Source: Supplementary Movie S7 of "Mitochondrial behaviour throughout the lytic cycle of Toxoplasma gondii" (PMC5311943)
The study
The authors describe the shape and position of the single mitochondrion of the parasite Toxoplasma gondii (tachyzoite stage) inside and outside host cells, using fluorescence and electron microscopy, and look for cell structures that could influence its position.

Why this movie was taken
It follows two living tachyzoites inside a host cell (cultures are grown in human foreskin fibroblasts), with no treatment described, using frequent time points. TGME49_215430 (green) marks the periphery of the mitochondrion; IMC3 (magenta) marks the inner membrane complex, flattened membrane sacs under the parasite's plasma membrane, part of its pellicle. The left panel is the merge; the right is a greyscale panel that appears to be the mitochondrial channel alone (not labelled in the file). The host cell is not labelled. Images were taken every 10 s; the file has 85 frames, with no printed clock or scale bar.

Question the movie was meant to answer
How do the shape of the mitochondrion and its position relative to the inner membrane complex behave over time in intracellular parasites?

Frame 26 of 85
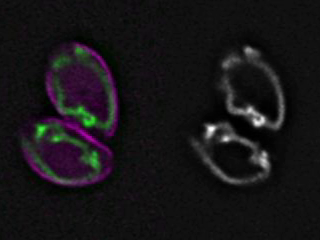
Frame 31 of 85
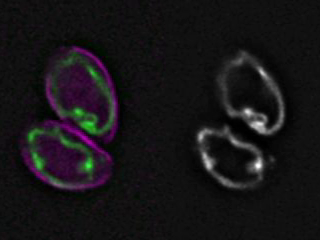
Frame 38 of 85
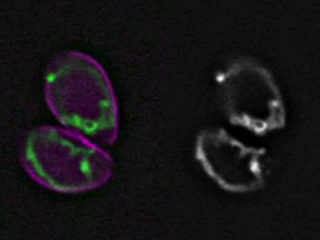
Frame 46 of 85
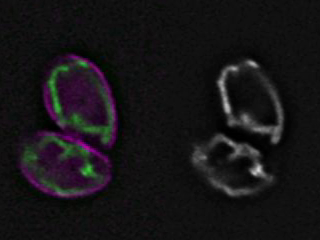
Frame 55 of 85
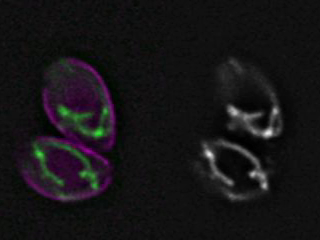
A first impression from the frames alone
The travelling bead is the apex of a second strand that closes onto the flank like a zipper. Seen: in frames 37-38 a narrow slot lies between the flank tubule and a second strand that meets it at the bead. In frame 53 a straight strand runs from the bead to the sister-facing end and encloses a triangle. The triangle narrows by frame 55 and is no longer resolved at 56. Inference: the bead may be a sliding three-way junction or a fold apex, with two limbs drawn together as it moves, rather than cargo in a single tubule. A straight strand fits tension. A widened segment with only its outline labelled could also give the slot.

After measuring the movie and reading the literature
A mitochondrial strand vanishes as its gap closes
In one living Toxoplasma parasite, a bright spot twice slid down one side of the looped mitochondrion ahead of a gap between two thin strands, and both times the gap closed and left only one strand.

A tachyzoite inside its host cell is said to keep one lasso-shaped mitochondrion against its pellicle. The finding proposed that a bead sliding down the flank is the apex where a second strand closes onto the flank like a zipper.

What cannot be tested comes first. The movie shows neither depth nor matrix, so it cannot tell a true junction from an unfused fold or from strands at different depths, and it measures no force.

The structure is real: two closing events, both in one of the two parasites. After drift correction, a bead runs toward the sister-facing end in frames 30-42 and again, on nearly the same route, in frames 46-56. A slot lies behind it in frames 35-42 and a triangle in frames 53-55. A row-by-row scan resolves two strands in those frames except frame 41, finds none in frames 43-48 and 56-59, and does find a plainly visible second strand in frames 62, 65 and 66. The inner strand is straight to within a pixel. A third bead run, frames 67-72, shows no slot, so the loop accompanies two of three runs.

The zipper itself is not supported. With the slot open, signal across the flank is clearly raised. After closure it returns to, or falls below, the one-limb level in both events. The second strand is therefore lost from that place, not laid double along the first. It may be drawn in toward the basal end or may leave the imaged plane. Signal at the basal end rises in the second event but falls slightly in the first, so drawing in has support from one event of two. The bead speeds up late in the second event only. The inner strand is blurred at frame 35, and the bead's tail dangles in frames 49-52, so depth matters. A dilated, outline-labelled segment is unlikely for the triangle but possible for the oval of frames 40-42.

The paper describes brief extensions toward both ends and inward, and brackets this flank as a stable contact. Two panels of Fig. 6d include the bead unmarked; none shows the slot or triangle. The supplement text and Fig. S1 do not mention it. Four other movies were opened and cannot test it.

The nearest paper I opened reports and counts branch points migrating along tubules in the single mitochondrion of Crithidia. What is left as new is two closing side loops beside a pellicle-apposed tubule in one Toxoplasma cell. I score it as a new case of a known kind; fast volumes with a matrix marker would decide it.

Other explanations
1. Two strands at different depths, or a strand moving out of the plane; the bead is a crossing or an end-on tubule (about 18%). For: images look like a thin optical section; inner limb blurred at f35, sharper at f36; the tail dangles in f49-52 and is a full strand only at f53; signal after closure drops to or below one-limb level, as loss from the plane would give; basal share did not rise in round 1. Against: limbs meet at the bead in f53, 54 and 55.
2. Dilated segment with labelled outline (about 12%). For: peripheral marker (Fig. 1), small hollow basal rings in f19-31, the oval at f40-42. Against: f53 triangle dark to below background, straight inner side, long separate strands elsewhere. Not excluded for f40-42.
3. Literal two-ply zipper (about 2%). Against: a check, 2 of 2 events.
4. Cargo in one tubule (about 2%). Against: the second limb.
5. Artefact: drift, repeats, deconvolution, compression (about 1%). Silent in control frames; ringing may deepen dips but cannot make a triangle up to 17 px wide.

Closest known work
NEAREST, opened: PMC6310254, single mitochondrion of Crithidia fasciculata; 'branch points were also observed to migrate along tubules', sliding 2.8 events per 30 min, with fusion and fission counted. Same: a moving meeting point in a one-mitochondrion parasite. What is left as new: two closing side loops beside a pellicle-apposed tubule in one Toxoplasma tachyzoite.
Opened: PMC11486366, T. gondii mitochondrion 'very dynamic in terms of internal movement', 10 min intervals, branches mostly in division; PMC9845740 and PMC7018656, LMF1/IMC10 tethering and mutants with extra branches. No loop closure or sliding in the passages read.
Abstracts only: PMC11494354 and PMC8355327 (ER networks, tension, tubule dynamics); PMC7478960 (mammalian mitochondrial dynamic tubulation).

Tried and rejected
Duplicate frames and drift: not the cause. Two-ply zipper: rejected in 2 of 2 events. Basal gain of signal: seen in round 2, absent in round 1. Late acceleration: round 2 only. Third run f67-72: bead moves from (74,93) to (100,110) without a resolved slot. Left-flank bead f7-22: mostly stationary at rows 77-88, moves only at f21-22. First straightness fit of f55 failed because the peak finder jumped between strands; the restricted refit gives 0.27 px. The f66 fit had the same fault and is not used. f41 misses the dip threshold.

